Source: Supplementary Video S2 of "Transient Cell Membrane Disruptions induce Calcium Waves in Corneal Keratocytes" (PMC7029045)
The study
The authors use a multiphoton laser to make a small, transient tear in the plasma membrane of one corneal stromal cell, in human or mouse cultures or in human corneal tissue, and record calcium in that cell and its neighbours under different media and drugs.

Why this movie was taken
It is the calcium-free condition in a set testing where the calcium for any response comes from. Primary human corneal stromal cells (passage 3–6) lie in calcium-free keratinocyte medium (K-SFM) with no added drug; the comparison movie has 1 mM calcium added. Green is the calcium dye Cal-520-AM (brighter when calcium rises). The small red circle marks the laser target on the source cell; the methods give a 9 µm target region and one 820 nm pulse at full power. Single panel, 20x objective, 50 scans at 1 per second. The exact frame of the pulse is not stated. No scale bar or printed clock; the strip at the left edge is not explained.

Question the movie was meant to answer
Without calcium in the medium, does the dye signal change in the targeted cell or in other cells after the laser pulse, and if so when and where?

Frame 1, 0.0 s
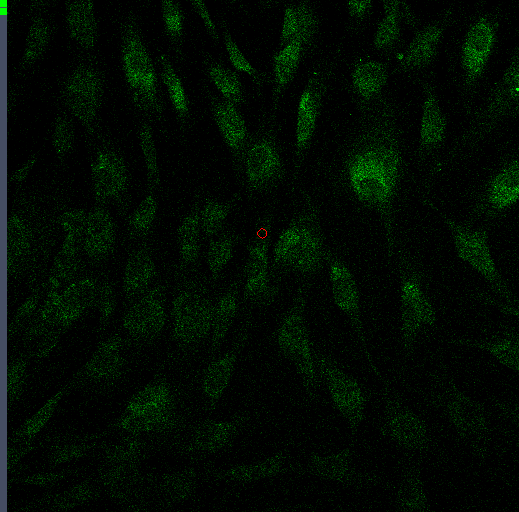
Corneal stromal cells keep cytosolic calcium very low, roughly 100 nM, by pumping it out across the plasma membrane and into the endoplasmic reticulum. A membrane tear normally lets calcium rush in down its gradient, and in many cell types that influx triggers resealing. Injured cells can also release ER calcium through IP3 receptors and alert neighbours through leaked ATP or gap junctions. Calcium-free medium largely removes the inward gradient, so any Cal-520 rise here would point mainly to internal stores, although trace calcium may remain if no chelator is present.

The culture looks at rest: most cells, spindle-shaped or more spread, hold a dim, fairly even Cal-520 signal, with no bright cell at the target and no graded ring of activated cells around it. The target lies at the faint, thin upper end of an elongated cell, close to a broader neighbour, so the wound would probably open in a thin process rather than over the nucleus. One large cell up and to the side is brighter around a darker nucleus; this may reflect dye loading, dye trapped in organelles, cell thickness or higher resting calcium, which a single frame cannot separate. Nothing shows that the pulse has fired yet, so I take this as the baseline.

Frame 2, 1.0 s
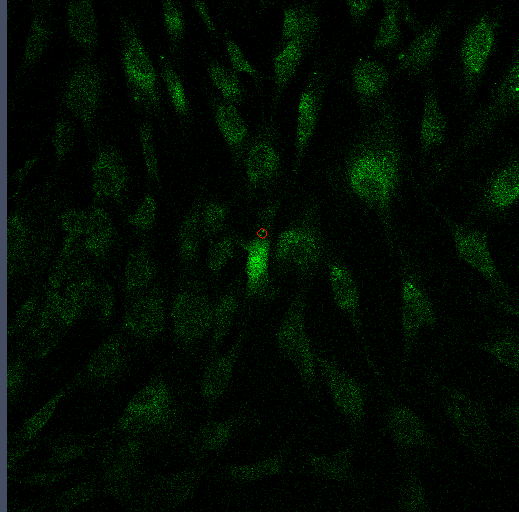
The wounded cell has raised its cytosolic calcium within one scan, so the pulse almost certainly fired between these frames. Cal-520 brightens about fivefold through the cell body just below the target and picks out a short side process that was too dim to see, then fades toward the far end. The faint process beyond the target stays dim in absolute terms but also rises roughly three- to fourfold, so calcium has climbed on both sides of the wound.

If the target circle is drawn at 9 µm, the rise in the body alone spans about 40 µm in about a second, farther than buffered calcium usually diffuses from a point. With little calcium outside to enter, the likeliest source is the cell's own stores, either opened by IP3 receptors or damaged directly by the laser. The store need not be the IP3-sensitive ER: in cultured astrocytes, a mechanically stimulated cell's own rise survives calcium-free medium, thapsigargin and IP3-receptor block (PMC5640625). Trace calcium entering through the tear could still contribute or act as the trigger. The body looks strongest partly because it is thicker, since the relative rise in the process is not far behind.

No neighbour has clearly responded, including the broad adjacent cell, so the signal is so far confined to the source cell.

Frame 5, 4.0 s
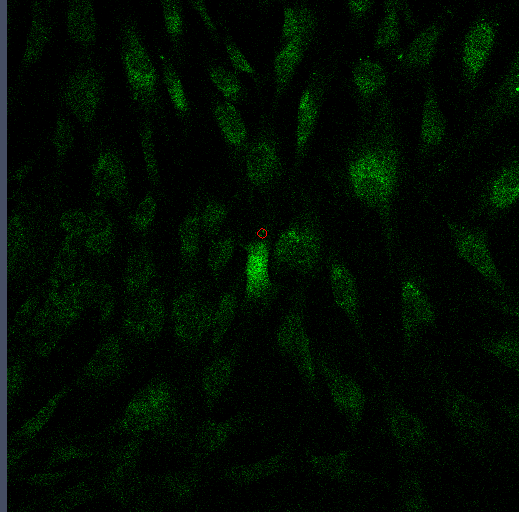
The wounded cell is holding its calcium high, and the rise now reaches further through the body, away from the tear. After the near-instant jump, the Cal-520 signal evens out and its lower edge advances only about 10 µm in three seconds, if the target circle is 9 µm wide. That slow phase fits calcium diffusing and being buffered after an initial burst better than a fast regenerative wave, although weak continuing release from stores could also feed it. Persistence for three seconds means pumping has not yet outpaced supply.

Nearer the wound, the signal falls: the short side process and the faint process beyond the target fade. Thin processes have much membrane per volume, so pumps may clear them sooner, but calcium or dye escaping through an open tear is also possible.

The broad adjacent cell stays flat. One spindle-shaped neighbour, roughly 65 µm from the target, may have lifted faintly over the last two scans, but two scans are too few to separate this from flicker. Any alarm signal released so far has not produced a clear calcium response.

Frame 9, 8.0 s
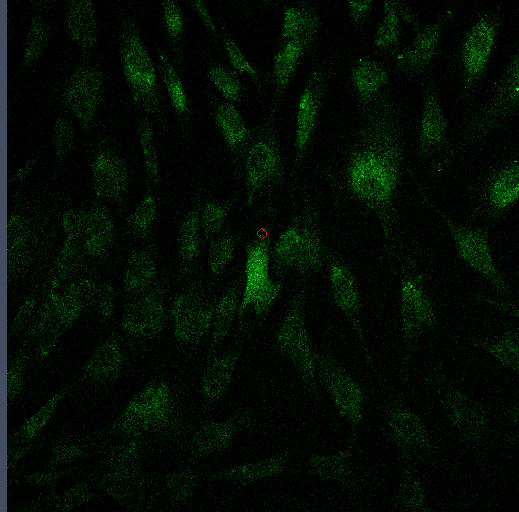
The wounded cell is redistributing its calcium: the level falls in the body near the tear while the far end fills. Cal-520 now outlines a flared, forked end that was barely visible at 4 s. The cell has probably not spread, since several seconds is short for that much growth; rising calcium has more likely lit up cytoplasm already there. If the circle is 9 µm wide, the front moves at about 2–5 µm/s, depending on how faint an edge is counted, well below the 10–50 µm/s typical of regenerative calcium waves in other cells. A dimming peak behind an advancing edge fits buffered diffusion of the initial burst plus some pumping. Weak local release from stores could still help, because the front has not clearly slowed as simple diffusion would predict.

The fall near the tear gives no sign of large sustained influx, as expected without added calcium, but cannot show whether the membrane has resealed.

The response may no longer be confined to the source cell. A spindle-shaped neighbour, roughly 65 µm away, has held its calcium about 30% above its first scans since 3–4 s, a small but steady lift beyond its flicker. Small molecules such as ATP can diffuse that far in a few seconds, so this could be a weak first response to a factor from the wound. The closer cells, including the broad adjacent one, remain at baseline.

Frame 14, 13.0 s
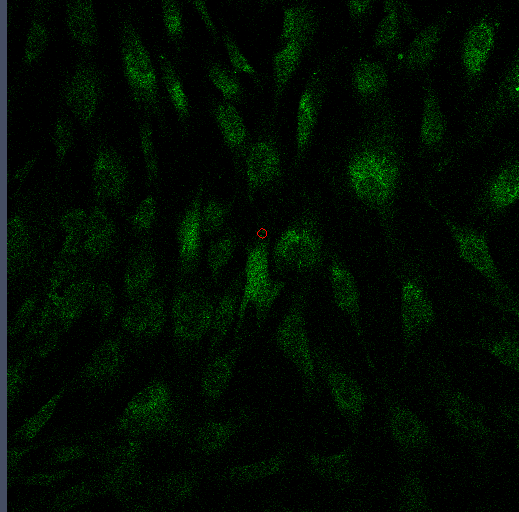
A second cell has now joined the response fully: the spindle-shaped neighbour, roughly 65 µm from the target if the circle is 9 µm wide, turns its faint lift into a steep calcium rise. Its Cal-520 signal leaves the low level at about 10–11 s and climbs through 13 s, lighting the body and a faint process. A slow foot followed by a steep upstroke fits IP3 building up until the receptors on its ER release calcium cooperatively, which needs little external calcium. The delay argues against direct laser damage. ATP or another factor leaking from the wound could diffuse this far in several seconds and act through Gq-coupled receptors.

Cells lying between the two stay near baseline, so simple cell-to-cell relay through gap junctions fits poorly, though an unseen contact or a spontaneous transient remains possible. Uneven receptor sensitivity could explain the skip. The broad adjacent cell stays flat.

The wounded cell keeps dimming yet stays above baseline, as calcium clearance probably overtakes release.

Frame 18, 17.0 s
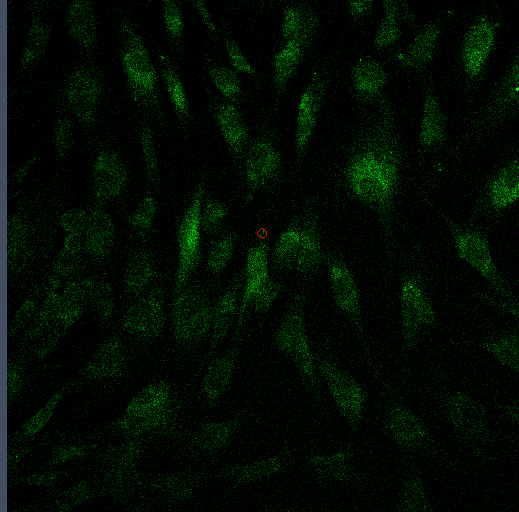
The responding neighbour brings its calcium to a plateau while the wounded cell keeps recovering. In the neighbour, Cal-520 climbs until about 15 s, then holds through 17 s as the signal fills the thin processes at both ends. The process on one side lights with the body, while the other follows two to three seconds later, so calcium spreads or is released along the cell. A rise over roughly four seconds, then a hold, fits receptor-driven IP3 release from its own ER. It peaks while the source cell is falling, so it is probably not just receiving calcium from that cell; without added calcium outside, large entry is also unlikely.

The wounded cell dims further in both its forked far end and its body, which stays above baseline. Clearance into stores or out of the cell probably dominates, though slow dye loss through an unsealed tear could contribute.

The small cell lying between the responder and the wounded cell has begun a faint lift, about 20–25% above its earlier level since 15 s, just as the responder peaks. That is small but steady, and it leaves open that the responder is passing a signal on. The other small cell beside the responder and the broad adjacent cell stay at baseline.

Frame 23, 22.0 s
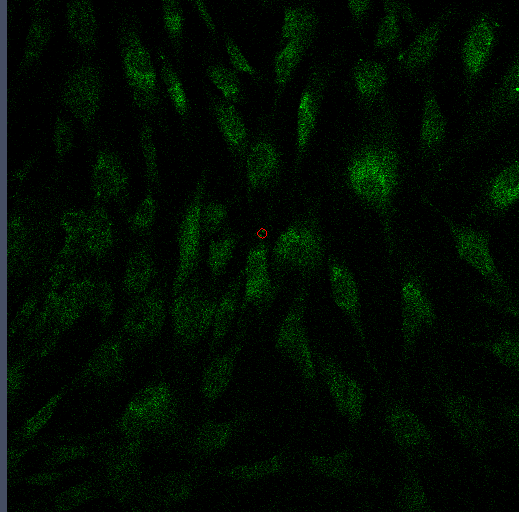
The responding neighbour is now bringing its calcium back down. Its Cal-520 signal is highest at about 15–17 s, then falls through 22 s, most clearly in the body, while the late-filling process at one end is still close to its peak. The hold was therefore a short, rounded peak in a transient whose steep part has lasted just over 10 s so far. This fits a limited release from the ER, with calcium then spreading along the cell and pumps overtaking release as IP3 receptors close or the stimulus fades. In many cells, store-operated entry sustains a later plateau; its absence here is what calcium-poor medium should produce, though a weak stimulus could also give a brief response.

The wounded cell loses about another third of the signal in both its mid-body and its forked far end, leaving the body modestly above baseline.

The small cell between the two keeps rising slowly: it now stands roughly 45% above its earlier level, too large and too sustained for flicker. A third cell is therefore being recruited while its neighbour, the first responder, declines, which would fit a factor passed on by that cell or a slow build-up of IP3 driven from the wound. The other small cell beside it and the broad adjacent cell stay within flicker.

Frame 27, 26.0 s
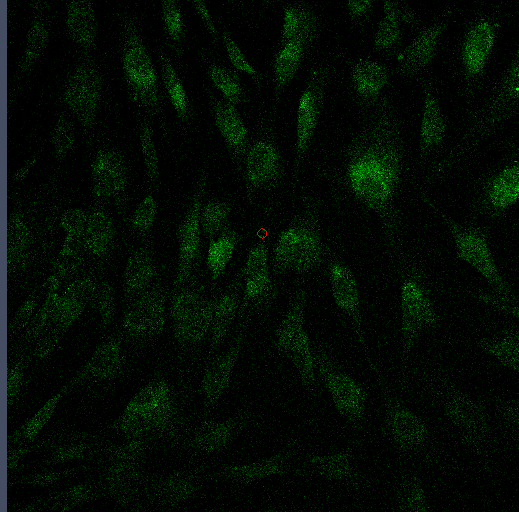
The third cell now responds fully: the small cell between the wounded cell and the first responder, roughly 40 µm from the target if the circle is 9 µm wide, turns its slow lift into a steep calcium rise. Its Cal-520 signal accelerates from about 23 s and climbs steadily through 26 s. Both its faint foot and its steep rise come about 12 s after those of the farther neighbour, so timing does not simply follow distance from the wound. The cell may have a higher threshold or slower IP3 build-up for a factor leaking from the wound. Alternatively, the first responder, its close neighbour, may have passed the signal on through ATP or gap junctions; the foot began as that cell peaked, which fits relay but could be coincidence. In calcium-poor medium, ER release remains the likeliest source of the steep rise.

The first responder keeps falling towards baseline, and the wounded cell dims further, with its residue mostly in the lower body. The small cell just above the new responder stays within, or at the edge of, flicker.

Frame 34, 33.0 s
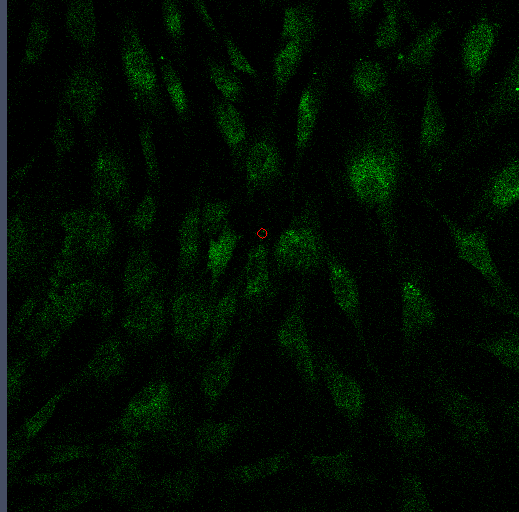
The third cell passes through its calcium peak and is already clearing it. Its Cal-520 signal is highest at 28–29 s, then falls, and by 33 s it has lost more than a third of its rise. As it peaks, the signal fills the cell's pointed lower end and a short corner facing the wounded cell. Those tips were probably already there, and calcium reaching them from the body made them visible. The steep rise of about five to six seconds after a slow foot, with a rounded top, resembles the first responder's transient, so the same mechanism, receptor-driven IP3 release from the ER, is likely in both, though the trigger for this late response remains unresolved.

The first responder has cleared most of its load without added external calcium, but its body pauses on a low shoulder, about a third above its resting signal, from 28 s. Weak continuing release or slow final clearance could explain it.

The wounded cell's mid-body is back to its pre-wound signal and begins to show a darker oval, while its lower body still holds a residue, with no second rise.

No fourth cell joins: the small cell just above the third responder and the broad adjacent cell stay within flicker.

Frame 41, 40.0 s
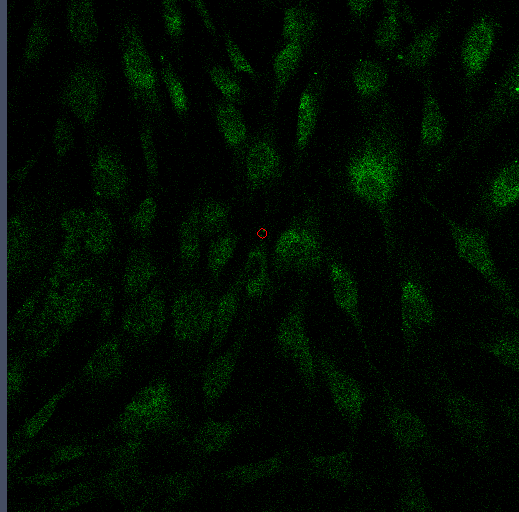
The third responder clears its calcium load and completes most of its recovery. Its Cal-520 signal keeps falling from 33 s, most of the remaining drop coming by about 38 s, and by 40 s the body is close to its resting neighbours, with the pointed end and the corner facing the wound faint again. Its transient is about 10 s wide at half height, the same as the first responder's. This fits a finite ER release ended by pumps, with no large sustained entry phase, as expected in calcium-poor medium. Similar kinetics still do not identify the trigger.

The wounded cell shows its dark oval, probably the nucleus, more plainly, with residual signal around and below it. Its mid-body is now nearly a third dimmer than before the wound, although the other cells have not bleached, so the cell has probably lost dye through the tear; calcium below its former resting level, local bleaching by the pulse or a change in cell shape could contribute. Dye in organelles or thicker cytoplasm may account for much of the residue. The cell has kept visible dye, which argues against gross rupture but does not prove resealing.

The first responder leaves its low shoulder and comes to rest by about 38 s. No fourth cell joins, so the spread appears to have stopped for now.

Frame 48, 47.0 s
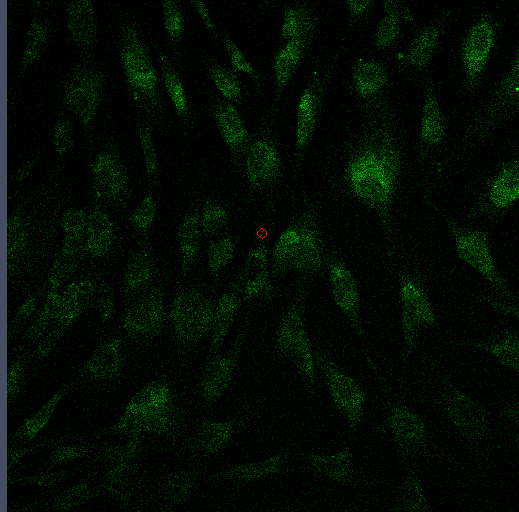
The culture has settled back to rest, and no cell starts a new calcium transient between 40 and 47 s. The third responder now matches its quiet neighbours, so its recovery is complete, and the first responder stays at rest. Neither cell fires again. Repeated oscillations would need continued IP3 production and ER refilling, so the stimulus has probably faded, though stores left partly empty in calcium-poor medium could also prevent a second release.

The wounded cell holds a faint Cal-520 rim around its dark nucleus and a small residue below it that is still slightly brighter than before the wound. The dark central area has dimmed by about another quarter since 40 s, while cells elsewhere held steady to within a few percent, so it is probably still losing dye slowly, or its nuclear calcium is still falling. There is no late influx, but resealing remains untested.

The broad adjacent cell and the large bright cell keep their perinuclear signal within flicker. The bright cell's steady pattern makes dye loading, organelle dye or thickness likelier than a wound response, though high resting calcium remains possible.

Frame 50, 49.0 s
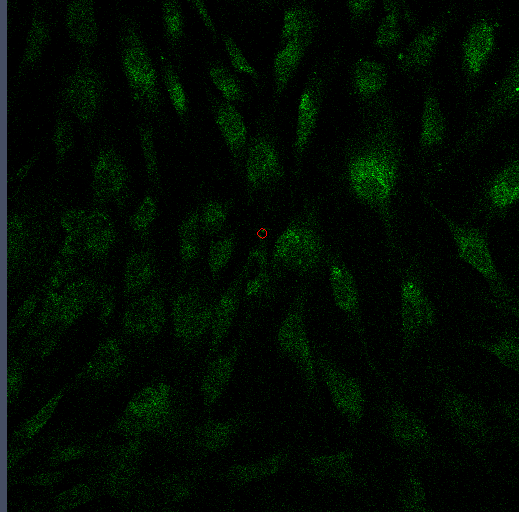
The culture ends the recording at rest, with no new or repeated calcium transient between 47 and 49 s. The wounded cell's perinuclear rim looks a touch fainter, leaving mainly the small residue below its nucleus, but the change is close to scan-to-scan flicker. Both responders and the broad adjacent cell stay steady, and the large bright cell keeps its pattern.

Across the movie, the targeted cell responded within a scan. One neighbour crept up from 3–4 s and rose steeply at about 11 s; another crept up from 15 s and rose steeply at about 23 s. Both neighbours cleared their load. These cells can therefore raise and lower calcium without calcium added to the medium, which points to internal stores, probably the ER in the neighbours and less certainly so in the wounded cell; trace external calcium is not excluded. The response was sparse, and its order did not follow distance, so leaked ATP acting on unevenly sensitive cells, local relay or chance spontaneous transients all remain possible, although no cell elsewhere in the field fired. Whether the tear resealed is not shown.

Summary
Corneal stromal cells store calcium in the ER and keep cytosolic calcium low with pumps, so they can signal even when little calcium can enter from outside. At 0 s the culture is at rest. By 1 s the targeted cell raises its calcium about fivefold in the body beside the target, which dates the pulse to between these scans. The signal spreads to its forked far end by 8 s, then declines. A spindle-shaped neighbour about 65 µm from the target creeps up from 3–4 s, rises steeply at about 11 s, peaks around 15–17 s and is at rest by about 38 s, after a low shoulder. A smaller cell between them, about 40 µm away, creeps up from 15 s, rises steeply from about 23 s, peaks at 28–29 s and is nearly at rest by 40 s. No other cell in the field responds, and none fires twice. ER release ended by pumping probably explains the neighbours' single transients. Leaked ATP or local relay may have recruited them, but neither is shown. (Distances assume the circle is drawn at 9 µm.)

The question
Yes: without added calcium, Cal-520 rises in the targeted cell within one scan (0 to 1 s) and in two neighbours, steeply from about 11 s and 23 s after slow feet. The 8 s frame shows the targeted cell's response, the 22 s frame the first neighbour's decline as the second begins, and the 33 s frame the second's, past its peak. The 49 s frame shows both neighbours back at rest. The movie answers when and where clearly, but the cause only partly. It favours internal stores without excluding trace external calcium, and with a single baseline scan it cannot exclude spontaneous neighbour transients, though dozens of cells elsewhere stayed quiet. In the comparison movie with calcium, the response covers several times more of the field and the targeted cell stays raised to the end. In the thapsigargin movie, the targeted cell still rises but no neighbour does, which suggests that only the neighbours' signal depends on a filled ER; astrocytes behave similarly (PMC5640625). Each of these comparisons is one movie.

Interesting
1. The wounded cell ends dimmer than it began: at 49 s its central body has about half its pre-wound signal, with a small brighter residue below, while other cells do not bleach. The targeted cell in the thapsigargin movie also ends dimmer. Dye may have leaked through the tear; bleaching by the pulse, lower calcium or a change in shape could contribute. Confidence: high for the loss, moderate for leakage. Test: load a calcium-insensitive dye alongside Cal-520 and add an impermeant dye after wounding.

2. The farther neighbour responds about 12 s before the nearer one, whose slow rise starts as the first one peaks, while the broad cell beside the wound stays quiet. Receptor sensitivity may differ, or the first responder may relay the signal. Confidence: high for the order, low for the cause. Test: repeat wounds with apyrase, P2 receptor blockers or gap-junction blockers, and record a long unwounded baseline.

3. Both neighbours make single transients, about 10 s wide at half height, with a slow foot and no large sustained phase. The foot fits IP3 building to a threshold. Absent store-operated entry could explain the brevity, or the stimulus may be brief. Confidence: moderate. Test: add EGTA, restore calcium after wounding, or repeat the thapsigargin wounds in enough cells to compare source and neighbours.

